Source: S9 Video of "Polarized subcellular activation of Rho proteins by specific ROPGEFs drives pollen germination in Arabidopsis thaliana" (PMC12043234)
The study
ROPGEFs (GEFs) are proteins that activate ROP GTPases, the plant Rho-type switches involved in polar growth. The authors ask which pollen-expressed GEFs act in pollen germination, using mutants and live imaging of fluorescently tagged GEFs in pollen germinating in vitro. GEFs have a conserved catalytic PRONE domain between variable N- and C-terminal regions.

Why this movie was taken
It belongs to a set of truncation constructs testing what each variable region contributes. The pollen is from wild-type (Col-0) plants carrying GEF9 with its C-terminal region deleted (GEF9ΔC), fused at its N-terminus to the yellow fluorescent protein mCitrine and driven by the GEF9 promoter. Yellow shows where the truncated protein is. Pollen lies on solid germination medium with 24-epibrassinolide. Single-channel confocal images, one panel, one frame every 30 s; the printed clock runs from -15.0 to 5.0 min relative to a reference frame chosen by the authors. Scale bar 10 µm.

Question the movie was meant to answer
How is GEF9 without its C-terminal region distributed in the pollen grain over time, and does that distribution change?

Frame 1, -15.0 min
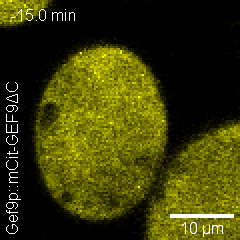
A pollen grain here is preparing, or failing, to choose a site for its tube. Its large vegetative cell, which carries the sperm cells, has to break through the wall at one place, and this requires a local plasma-membrane domain of active ROP. GEFs make that domain by using their PRONE domain to swap GDP for GTP on ROP, and active ROP then directs actin and secretion to the spot. In other work on pollen GEFs, the C-terminal region has been linked to autoinhibition and to binding receptor-like kinases at the membrane. Removing it from GEF9 therefore tests whether the PRONE domain and N-terminal region can still place the protein at the cell edge. The grains are wild-type, so their endogenous GEFs should still be able to support germination.

At -15 min the grain, about 20 by 27 µm and smoothly oval, has not germinated. mCit-GEF9ΔC fills the cytoplasm, as it does in the neighbouring grains, and is excluded only from a few dark pockets, probably vacuoles or other organelles. No continuous membrane rim or sharp cortical patch stands out. The signal is slightly stronger toward the pole farthest from the large neighbour, but it is broad and extends inward, so it could simply reflect denser cytoplasm there or a tilted optical section rather than recruitment.

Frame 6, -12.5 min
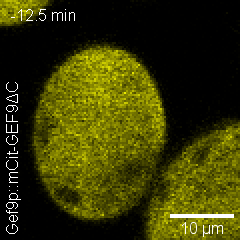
The vegetative cell is rearranging its interior, but GEF9ΔC has not moved to the cell edge. Over 2.5 min the pockets that exclude the protein shift and change shape: the one along the flank fades and slides by a micrometre or two toward the pole nearer the large neighbour, while another close to that pole grows larger and darker. The neighbouring grain also gains a dark pocket. These changes build up over successive frames, so the pockets are probably vacuoles or other large organelles drifting slowly, at about 1 µm/min or less, and passing into and out of the optical section. Rapid actin-based streaming would carry them much farther between frames, although streaming of small, unlabelled organelles would not be seen here.

mCit-GEF9ΔC simply fills the cytosol around them. The far pole stays brighter, but the signal there still grades inward without sharpening into a cortical patch. Some of that gradient probably comes from organelles displacing cytosol at the opposite end. The living, active cytoplasm makes it unlikely that the protein is diffuse merely because the grain is dead. The grain has not germinated, so recruitment could still come later.

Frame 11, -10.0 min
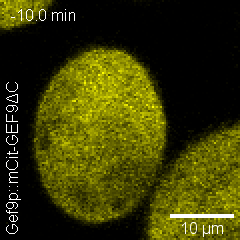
The vegetative cell's cytoplasm keeps rearranging and redistributes GEF9ΔC with it, but the protein still forms no sharp domain at the cell edge. A richer zone appears along the flank between the far pole and the large neighbour, is most distinct near -11.5 min, then broadens and merges with the bright cytoplasm of the far half. Its short life does not rule out recruitment, because in the study's film of full-length GEF9 a true membrane crescent lasts only about 2.5 min. Its depth says more: the full-length crescent peaks in the outermost micrometre, whereas this zone is evenly bright for 2–2.5 µm inward at -11.5 min and about 4 µm by -10.5 min. It is therefore more likely a mass of organelle-poor cytosol, although a brief, weak membrane association cannot be excluded.

At the opposite end, the dark pocket loses its sharp outline and becomes a diffuse, dimmer region, while a bright curved strand crosses the nearby interior at -10.5 min and is barely visible 30 s later. The strand is probably cytosol squeezed between organelles and crossing the section briefly, and the end-to-end contrast is probably set by where those organelles gather. The grain remains ungerminated.

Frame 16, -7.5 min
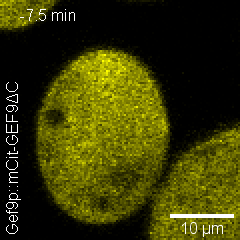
The vegetative cell moves a large, GEF9ΔC-free compartment along its flank while the richest GEF9ΔC signal settles closer to the far pole. On the side away from the large neighbour, a faint pocket becomes a sharply bounded compartment about 3 µm wide, probably a vacuole entering the optical section. It creeps roughly 3 µm toward the far pole and inward, at only about 1 µm/min; it is probably the same pocket that earlier drifted the other way. The dim regions at the opposite end persist and only change shape.

From about -9 min the bright zone narrows toward the far pole, and by -8 to -7.5 min it reaches the edge there, which makes it a candidate for weak recruitment. It still fades inward over several micrometres with no thin membrane-bound cap, and the signal just under the edge is no stronger than that 2–5 µm deeper, so organelle-poor cytosol gathering there explains it equally well. The smooth outline shows no bulge, so the grain has not germinated.

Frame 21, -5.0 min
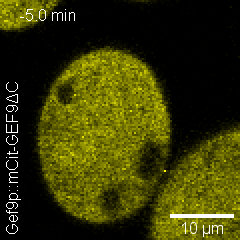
The vegetative cell lets the GEF9ΔC-rich zone at the far pole disperse without its ever sharpening at the membrane. The zone loses contrast by about -6.5 min and then blends into nearly even cytosol. Its disappearance alone would not exclude weak recruitment, since full-length GEF9's crescent in the study's own film also disperses before the tube emerges. But that crescent is a thin line at the edge, and here no such line appears at any point along the far half, so an organelle-poor mass of cytoplasm remains the better reading. At -5 min the signal is slightly richer along the flank between the far pole and the large neighbour, but it is shallow and diffuse, too weak to call a cortical domain.

The protein-free compartments, still probably vacuoles, keep travelling. The one on the opposite flank moves about another 4 µm toward the far pole at a slow pace, about 1.5 µm/min. Near the other end, two hazy dim regions sharpen into distinct pockets, and one shifts toward the neighbour-facing edge and lengthens. A smaller pocket behind the flank compartment appears only briefly. The cytoplasm is therefore active, yet it places no GEF9ΔC visibly at the membrane, and the grain has not germinated.

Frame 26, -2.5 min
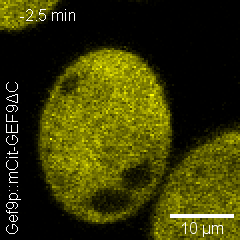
The vegetative cell brings two of its three GEF9ΔC-free compartments together at the pole nearer the large neighbour, crowding cytosol toward the rest of the grain, while the third stays on the opposite flank near the far pole. The pocket at the neighbour's pole widens from about 3 to 6 µm, mostly by -3.5 min. The one on the neighbour-facing side moves some 3 µm inward and toward it, leaving a narrow cytosolic bridge between them. If these are vacuoles, the widening could be swelling, fusion with an unseen one, or a larger part entering the optical section. The flank compartment stretches along the edge, then shortens, advancing only 1–2 µm.

The thin layer of cytosol between these compartments and the grain edge is a useful test, because membrane-bound protein should stand out there as a bright line. GEF9ΔC is no richer there than in the open cytosol. Signal rises again near the far pole, but it peaks a few micrometres inside the edge, and a similar rich area lies deep in the opposite half. Both fit cytosol redistribution better than recruitment, and no tube has emerged.

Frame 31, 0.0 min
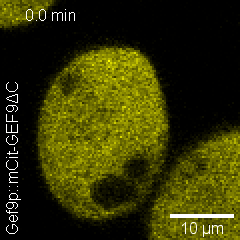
The vegetative cell now seems to begin germinating, and it does so without GEF9ΔC forming a visible membrane domain at the site. From about -1 min the smooth oval becomes lopsided: the grain wall pushes out into a low, blunt shoulder beside the far pole, on the neighbour-facing side, while the flank below it straightens. Turgor is probably pushing against wall that has locally weakened. The bulge is under about 1 µm, so later frames must show whether it grows into a tube.

GEF9ΔC-rich cytosol fills the shoulder right to its edge, but no bright cap lines it. Rich cytosol has returned to this end several times, so it may have been gathering near the future exit rather than merely passing, as I suggested. The wild-type grain's endogenous GEFs could be activating ROP there.

At the opposite end, the large compartment rounds up and deepens from about 3.5 to 5 µm, and the smaller one almost meets it. If they are vacuoles, swelling could help push cytosol toward the bulge, though a shifted section could look similar.

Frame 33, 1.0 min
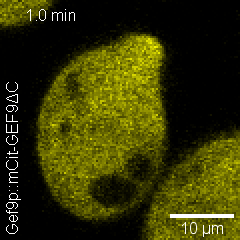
The vegetative cell is now germinating. The low shoulder has become a rounded tube tip about 7 µm wide, pushed out roughly 3 µm at the site it marked a minute ago. The wall bulges only slightly in the first 30 s, then most of the outgrowth comes in the next 30 s. This acceleration suggests that the weakened wall yielded and turgor drove cytoplasm through, with secretion supplying new membrane.

GEF9ΔC enters with the cytosol and is now richest in the tip, especially just behind its neighbour-facing edge. This is the best candidate for recruitment so far, but the patch is a couple of micrometres deep and grades back into a bright stream from the grain, with no thin membrane-bound cap. Organelle-poor cytosol filling a new tip would look the same, so persistence is the test.

The two large compartments at the opposite end barely change size, which weakens my suggestion that their swelling drives the bulge. A small new pocket appears on the far flank.

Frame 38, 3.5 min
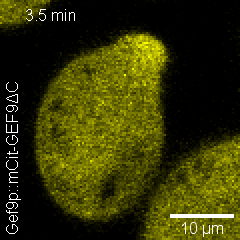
The vegetative cell has almost paused its outgrowth, while GEF9ΔC becomes concentrated in the new tip. After the earlier surge, the tip advances and broadens by less than 1 µm in 2.5 min, mostly on its neighbour-facing side. The initial turgor-driven yielding has probably ended, and further growth may wait on secretion and wall remodelling.

The tip signal passes part of the persistence test: it weakens near 2.0 min, returns by 2.5 min and is clearest at 3.5 min, when the tip outshines the grain. This strengthens the case for local retention, perhaps through weak binding to tip components. Yet the bright zone still reaches several micrometres inward with no thin membrane cap, so organelle-poor tip cytosol remains possible.

The large compartments at the opposite pole stay distinct until 2.5 min, then flatten or fade, leaving a narrow pocket at 3.5 min. They probably left the section or changed shape. The tip contrast survives their loss, so their crowding in this plane is not enough to explain it.

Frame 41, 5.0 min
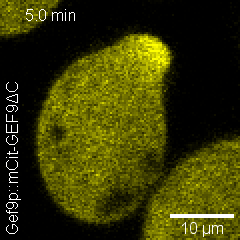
The vegetative cell now concentrates GEF9ΔC strongly at the tip, although outgrowth stays nearly paused. Allowing for a slight shift of the whole grain, the tip advances by under about 0.5 µm. At 4.0 min its signal is slightly strongest in the outer 1–2 µm beneath the neighbour-facing edge; it rises across the dome by 4.5 min, then at 5 min is strongest in a zone flush with that edge, about 5 µm along it and 2–3 µm deep. The tip is now about 1.8 times as bright as the grain's cytosol, up from about 1.55 at 3.5 min.

Enrichment without much new volume makes passive filling less likely and favours local retention, perhaps by binding active ROP, tip membrane or secretory vesicles. The neighbouring grains change size and brightness over the same minutes, so slight refocusing may contribute, but the cytosol in the grain's middle keeps the same brightness while the tip rises. Some of the brightest tip signal is clipped, so the contrast is a minimum and a thin membrane peak could be hidden. The zone is still too deep to be shown as purely membrane-bound.

At the opposite pole, a large protein-free compartment reappears by 4 min, widens, then becomes hazy, so it had probably left the section earlier. GEF9ΔC thus changes from cytosolic to tip-enriched, but clear enrichment follows emergence here, so this movie does not suggest that the truncated protein marks the site beforehand.

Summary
The vegetative cell germinates by breaking through its wall at one site, where GEFs are expected to activate ROP and ROP to direct actin and secretion. From -15 to about -1 min this grain stays smoothly oval. GEF9ΔC fills its cytosol, while protein-free compartments, probably vacuoles, drift at about 1–1.5 µm/min; two of them come together at the pole opposite the future exit, and a third moves up the flank toward the far pole. Rich zones of GEF9ΔC come and go in the exit half, but all are at least 2 µm deep and none sharpens at the cell edge. A low shoulder appears between -1 and 0 min. Most of a 3 µm outgrowth then comes between 0.5 and 1.0 min, probably as turgor pushes through weakened wall. Growth nearly pauses afterwards. The tip is about 1.4 times as bright as the grain's cytosol at 1.0 min, dips to 1.3 near 2.0 min, and reaches at least 1.8 by 5.0 min, concentrated beneath the neighbour-facing side of the dome. Endogenous GEFs in this wild-type grain probably supported germination, so the movie does not show that the truncated protein contributed.

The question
GEF9ΔC is cytosolic for most of the movie, and its distribution does change, but only once the tube emerges. Before that (-15.0 to 0 min) it shows only shallow, shifting gradients. The study's film of full-length GEF9 differs clearly: a thin crescent, confined to about the outer micrometre, appears at the future exit near -6.5 min, peaks around -5 min and disperses by about -4 min, before the tube emerges there. GEF9 without its N-terminal region also draws thin crescents, strongly from about -13.5 to -11 min and again near -2.5 min, although that grain makes no tube in its film. The same edge measurement finds no such crescent for GEF9ΔC. Together, in one grain each, these films suggest that the C-terminal region is needed for membrane marking before germination, while tip enrichment after emergence does not need it. This fits work on RopGEF12, whose C-terminal region binds the receptor kinase PRK2 (PMC3871813), though whether GEF9 works this way is not shown here. The early tip enrichment need not be specific: in the study's film, full-length GEF12, which shows no clear crescent, also becomes about 1.4–1.7 times as bright in a new tip. The later rise in GEF9ΔC is stronger, but its zone is 2–3 µm deep and partly clipped, so membrane binding is not established, and without a free-mCitrine or volume control some cytosolic accumulation remains possible.

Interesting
1. Enrichment strengthens while outgrowth is nearly paused (1.0–5.0 min), whereas full-length GEF9 in its film is richest in the new tip at 1.0 min and then declines. GEF9ΔC may be retained by active ROP or by vesicles: in other work, vesicles carrying ARO1 accumulate in the Arabidopsis bulge only after it starts to expand (PMC4404733). I am fairly sure of the order in this grain and unsure of the cause. Imaging GEF9ΔC with an active-ROP sensor and a free cytosolic marker, plus FRAP at the tip, would test it.

2. The final enrichment is one-sided, toward the neighbour-facing edge. It could forecast a turn in tube growth, or reflect a tilted section, since the grains shift slightly in focus near the end. The asymmetry is clear at 5.0 min, its meaning speculative. Longer z-stack movies could relate the enriched side to later growth direction.

3. Two large protein-free compartments gather opposite the exit before the bulge forms. In other work, actin collects at the cell edge in that half before germination and a large vacuole forms there later (PMC4404733), so they may reflect an already polarized interior rather than push cytosol toward the exit. Since they barely changed during the surge and sometimes left the section, I have low confidence in a causal role. A tonoplast marker imaged in 3D, with actin inhibitors and many grains, would show whether their position predicts the exit.

